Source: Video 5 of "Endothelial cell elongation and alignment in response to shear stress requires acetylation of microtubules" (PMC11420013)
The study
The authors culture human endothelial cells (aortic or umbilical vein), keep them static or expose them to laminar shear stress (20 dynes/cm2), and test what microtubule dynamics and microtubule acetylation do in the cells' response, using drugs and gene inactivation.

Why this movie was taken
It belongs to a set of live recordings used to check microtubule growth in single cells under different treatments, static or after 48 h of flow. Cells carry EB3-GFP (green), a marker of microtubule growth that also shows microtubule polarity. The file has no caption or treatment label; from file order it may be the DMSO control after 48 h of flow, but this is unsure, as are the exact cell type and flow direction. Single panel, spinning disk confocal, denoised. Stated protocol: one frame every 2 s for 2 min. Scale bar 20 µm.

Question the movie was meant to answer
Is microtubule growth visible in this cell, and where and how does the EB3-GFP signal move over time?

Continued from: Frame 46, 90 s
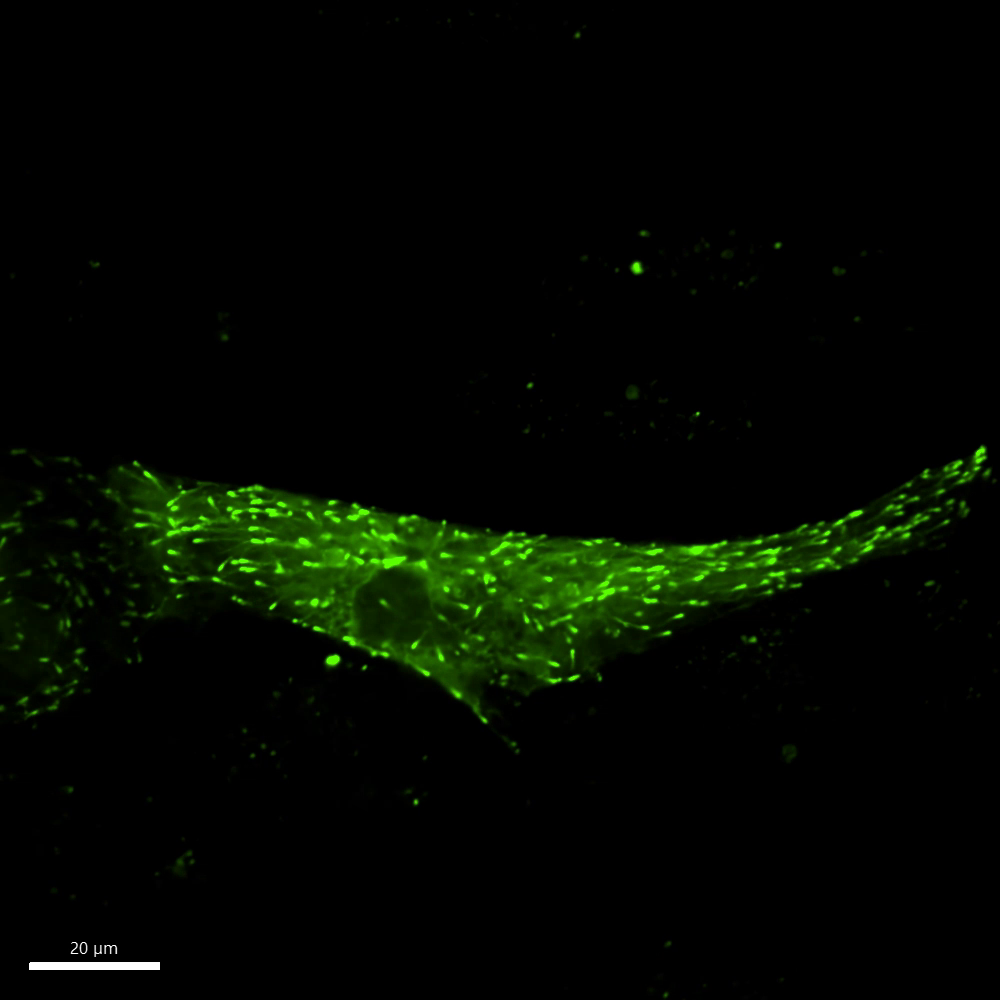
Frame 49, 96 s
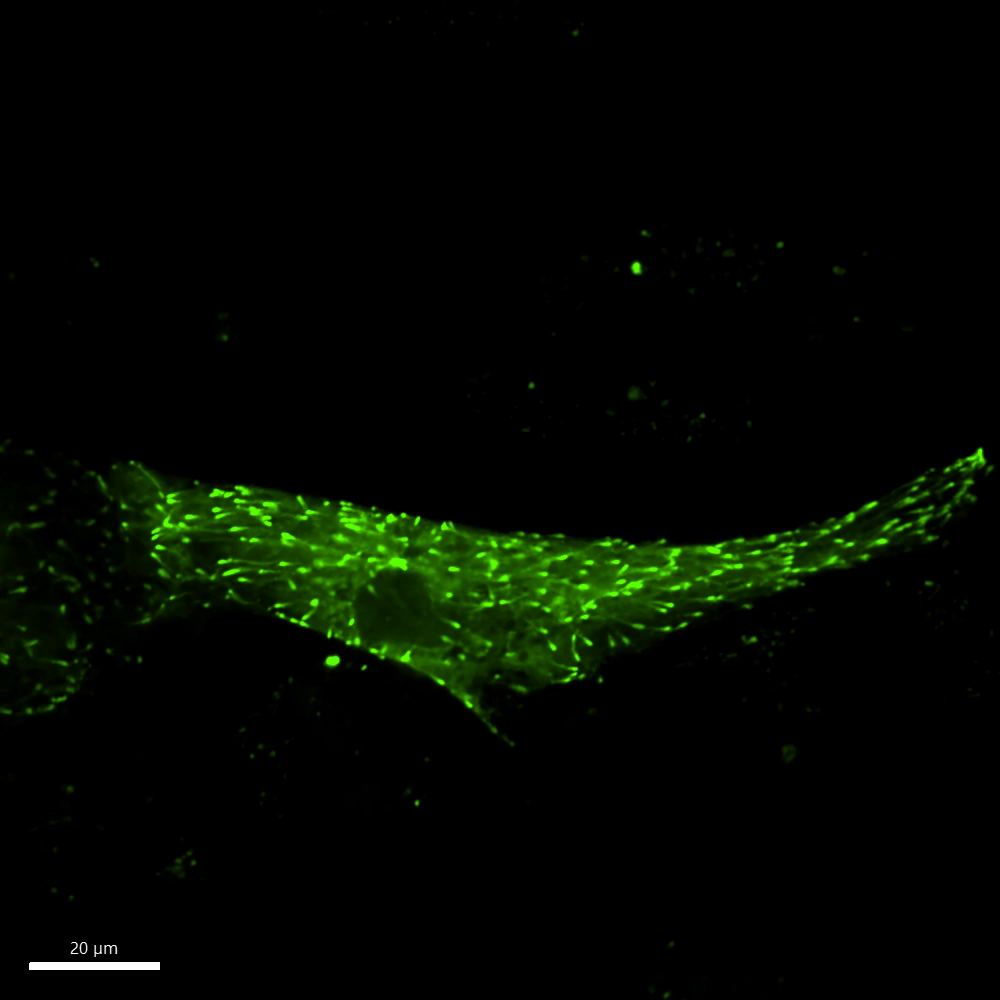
Microtubules keep growing into the short process. The comet that entered from its base advances about 2 µm outward in 6 s (0.3–0.4 µm/s), and a second bright comet now follows it in at the base. At the tip, the outer of the two EB3 spots disappears by 94 s while the inner one shifts back by less than 0.5 µm, so the visible end of the process falls about 1 µm short of its earlier limit. A slight withdrawal would look like this, but so would the loss of EB3 from a microtubule end that stopped growing.

The reversed-polarity comet advances a further 2.5–3 µm (0.4–0.5 µm/s) and nears the blunt-end side of the nucleus. It is faint by 96 s, while the nucleus also looks darker, so cap loss and a focus change remain hard to separate.

The perinuclear focus stays compact and in place as short comets gather again between it and the upper margin. This further supports repeated departures from a persistent nucleation site, probably the centrosome.

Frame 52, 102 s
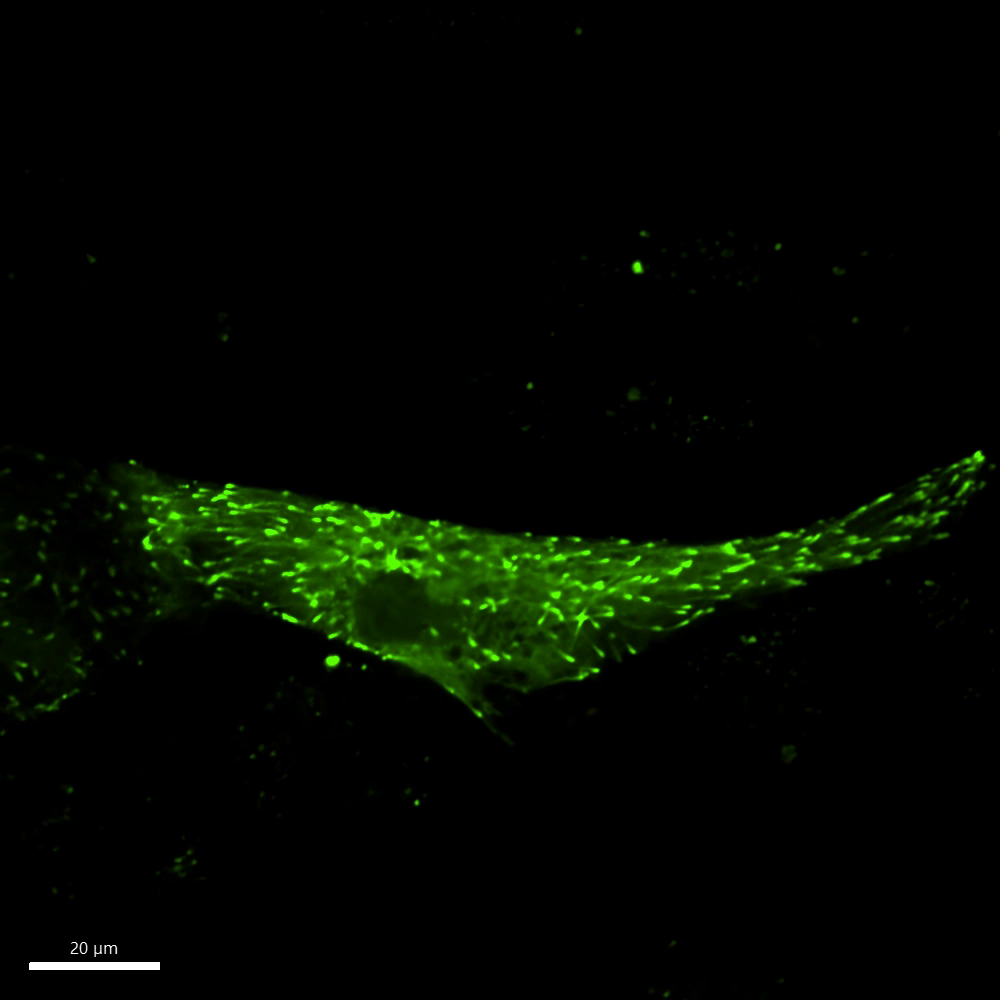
Two microtubules in the short process now behave differently. The leading comet stalls at 96–98 s and fades by 100–102 s, as expected for a pause or catastrophe, well short of the tip. The second comet, behind it, advances about 1.5 µm in 6 s (0.25–0.3 µm/s). At the tip the EB3 spot fades in place, so no comet is seen to reach it.

The perinuclear focus opens from a bar into a small star by 102 s, while comets crowd along the nearby upper margin, as expected if plus ends leave a fixed centrosome in several directions.

A second star forms between the nucleus and the arm by 102 s. It appears where a long-tailed comet rising from the lower side meets others, so it is probably a crossing of plus ends rather than a new nucleation site.

Lower-edge microtubules still grow armward, about 3 µm in 6 s. The reversed-polarity comet is last seen at the blunt-end border of the nucleus at 98 s, after crossing the whole nuclear area, and a second comet has begun moving inward over the arm-side part of the nucleus.

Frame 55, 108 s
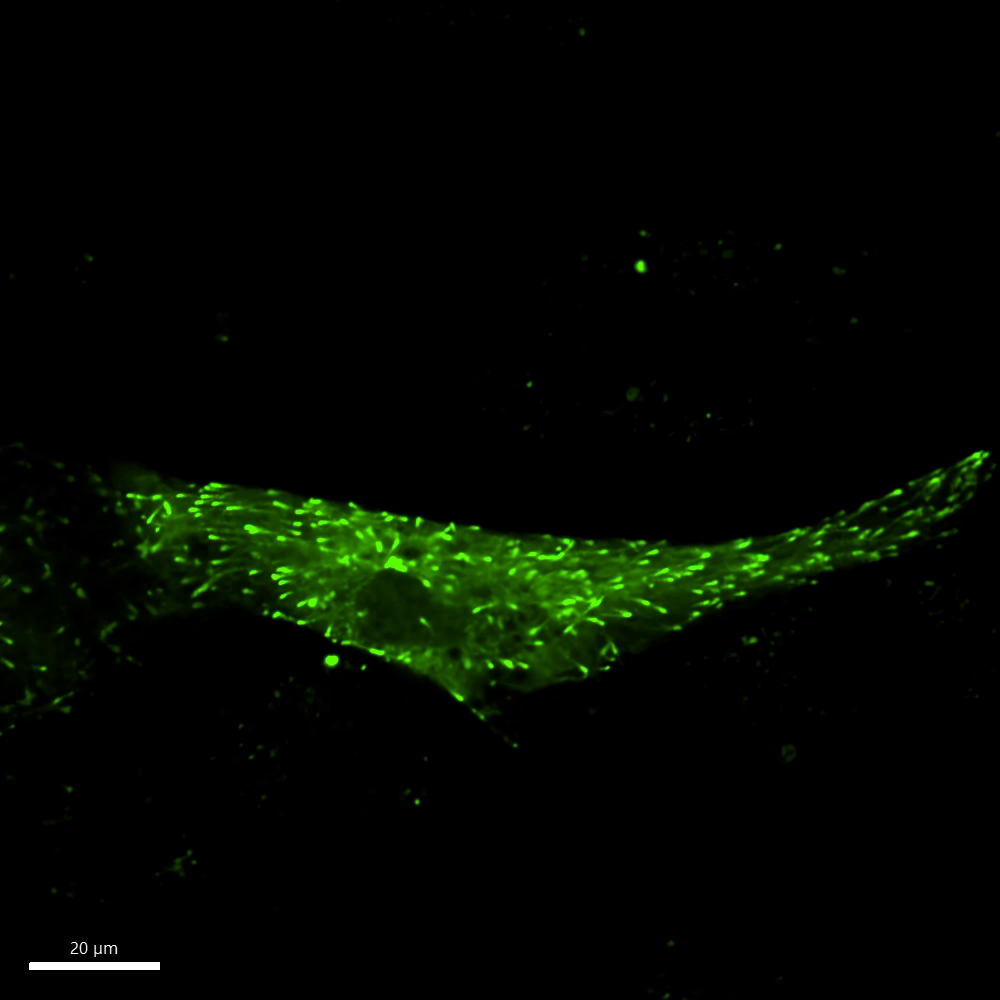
The perinuclear focus stays fixed while its output turns over again. Its star condenses to a compact spot by 104–106 s, then becomes a brighter bar with fresh spurs toward the upper margin by 108 s, while the comets crowding that margin at 102 s thin out. This is the expected pattern if the probable centrosome keeps launching plus ends that pause or stop at the cortex.

The second star, toward the arm, dissolves into separate, mostly armward-pointing comets. Its short life supports crossing plus ends over a nucleation site.

In the short process, the second comet to enter almost stops by 104 s and dims, like the one before it, so it probably paused or underwent catastrophe. Another comet is clear at the base by 106 s and advances outward by 108 s, making a third entry.

Over the arm-side nuclear area, the small inward comet moves about 2.5 µm toward the focus (0.4 µm/s), another exception to outward growth. Toward the blunt end, growth continues at 0.4–0.5 µm/s, without visible slowing.

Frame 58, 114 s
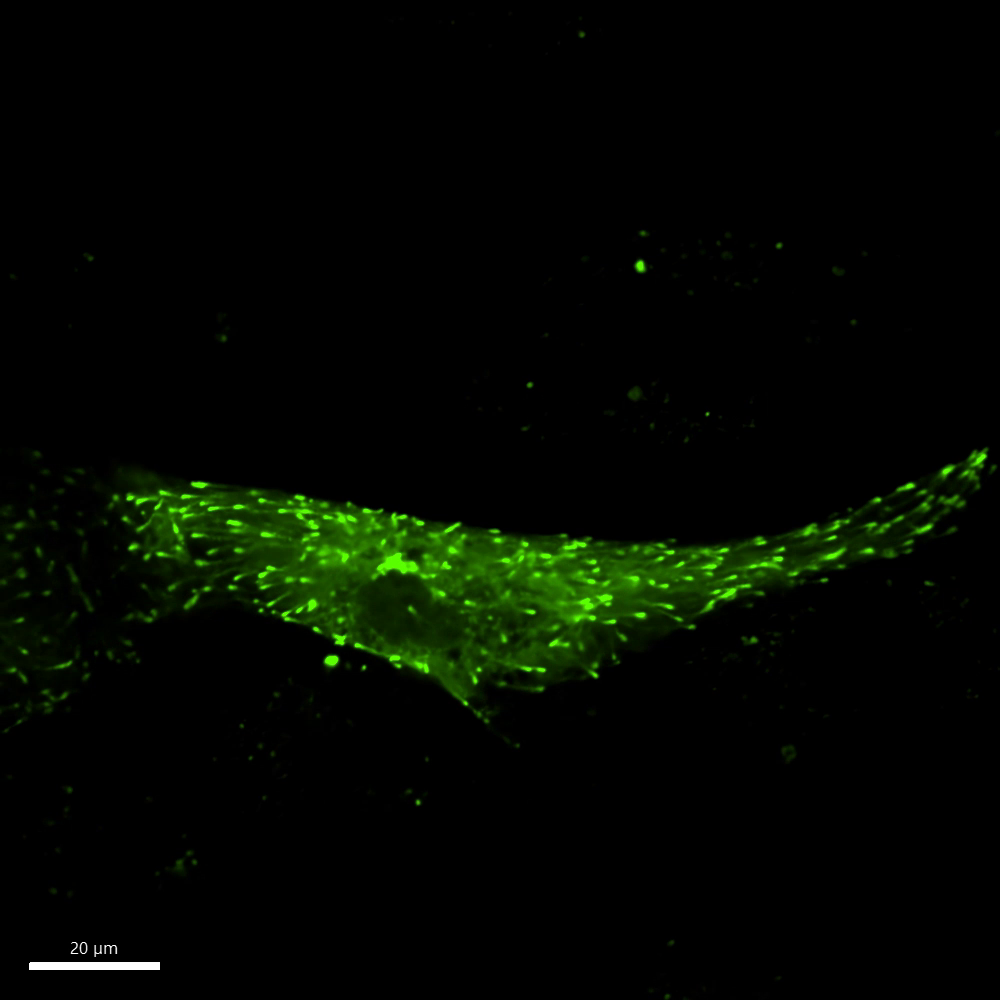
The small exception I noted over the nucleus at 108 s is now a clear case of persistent inward growth. Its comet moves about 2.5–3 µm across the nuclear area toward the perinuclear focus in 6 s (0.4–0.5 µm/s), about the same pace as before, with its tail trailing back toward the arm. The microtubule may have looped back or started away from the centrosome; its minus end is not visible.

The focus stays put but widens from a bar into an irregular cluster about 6 µm across by 114 s, while its earlier spur toward the upper margin is lost and short comets again line that margin. Several new plus ends probably overlap near the centrosome as earlier ones depart.

In the short process, two spots now advance in tandem, each by only about 1 µm (roughly 0.2 µm/s), while the tip spot stays almost still and dims. These ends are slower than the first comet to enter from the base, perhaps because the space narrows. Flank comets at the blunt end still advance at 0.4–0.5 µm/s, so growth shows no general slowdown after nearly 2 min.

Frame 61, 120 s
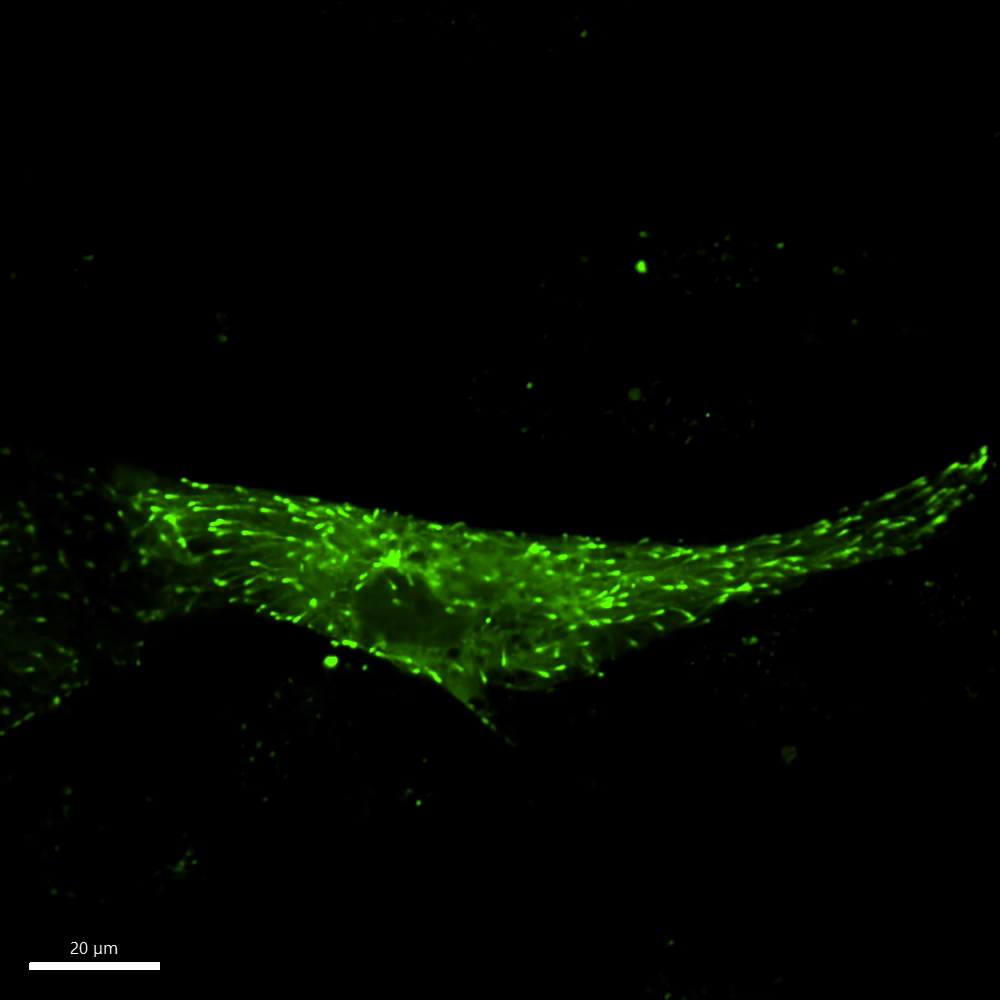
Microtubule growth continues to the end of the recording. The perinuclear focus stays put while its broad cluster narrows to a compact core by 120 s, with short comets spread along the nearby nuclear border. This fits plus ends leaving a persistent nucleation site, probably the centrosome, and being steered around the nucleus.

The inward-growing comet over the nucleus gains another 2–2.5 µm (about 0.4 µm/s), so its reversed polarity persists. Beneath the nucleus, some edge comets advance about 2.5–3 µm toward the process while others run toward the blunt end, as at 20 s; polarity along this margin is mixed.

In the short process, the two EB3 spots near the base each shift only about 1–1.5 µm (0.2 µm/s), while the tip spot dims with little net movement, so growth from the base to the tip remains unproven.

Blunt-end comets still advance at 0.4–0.5 µm/s and EB3 remains gathered at the arm tip. Growth is therefore sustained and mostly outward for 2 min, as expected of the flow control the authors label this cell to be.

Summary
Microtubules in this endothelial cell lengthen at their plus ends, where EB3 binds the newly added tubulin. EB3 leaves as that lattice matures, so each comet marks one growing end. From 0 to 120 s, hundreds of comets fill the cell. Followed automatically, about 1,000 comet tracks have a median speed of 0.35 µm/s, with no slowdown from the first 20 s to the last.

A bright focus at the nuclear edge stays in place, probably the centrosome. It opens into an aster-like pattern at 62 s and repeatedly sends comets toward the nearby margin and across or around the nucleus. About 98% of tracks in the arm grow toward its tip and about 90% on the blunt-end side grow toward that end.

Polarity is mixed elsewhere: roughly half the tracks over the nucleus, and along the lower edge beneath it, run each way. Inward comets are followed over the nucleus at 56–70, 66–98 and 98–120 s. In the short process, one plus end creeps toward the tip at about 0.15 µm/s (48–76 s). Three more enter from the base after about 84 s; the first stalls at 96–98 s and the second near 104 s. The cell's overall shape barely changes.

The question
Yes: microtubule growth is clearly visible. EB3-GFP comets advance through a nearly stationary cell from 0–8 s through 114–120 s, with bright heads leading and fainter tails behind. They move mostly outward from the perinuclear focus, best seen at 62 s, into the blunt end and arm, with exceptions over the nucleus and along the lower edge.

The authors' side-by-side video shows this same cell as the flow control, in human aortic endothelial cells. In their nocodazole-treated flow cell, EB3 marks long stretches of microtubule and few moving comets can be tracked, so the movement here reflects live polymerization. One cell still cannot show an effect of flow. Comets overlap, frames are 2 s apart, and loss of focus can mimic catastrophe; the arm-side part of the nucleus becomes hazier around 60–90 s, which may reflect such a change.

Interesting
First, comets crowd between the perinuclear focus and the nearby margin at about 20–54 s and 86–108 s, with a sparser period between, apart from a small cluster at the margin near 68 s. Nucleation or release may vary over tens of seconds, but a flank region away from this zone swings about as slowly, so chance and focus remain possible. Longer movies with centrosome and Golgi markers, compared with randomized departures, would test it.

Second, inward-growing comets cross the nuclear area, most from the arm side. They could come from non-centrosomal minus ends or microtubules that loop back. In umbilical vein endothelial cells, a substantial share of microtubules is non-centrosomal, and their free minus ends are stabilized by CAMSAP2 [PMC5898915]. Reversed polarity is secure here, the origin unknown. Rapid z-stacks with a whole-microtubule label and CAMSAP2 would help.

Third, EB3 persists at the arm tip, whereas in the short process plus ends enter from the base but slow and stop before the tip. A narrow space may impede growth, and the arm tip may favour retention of growing ends. The slowing is well supported, its cause a guess. Whether the process tip also withdraws at 92–94 s is unclear, since loss of one EB3 spot would look the same. A membrane marker, adhesion labelling and CLASP depletion could test it.

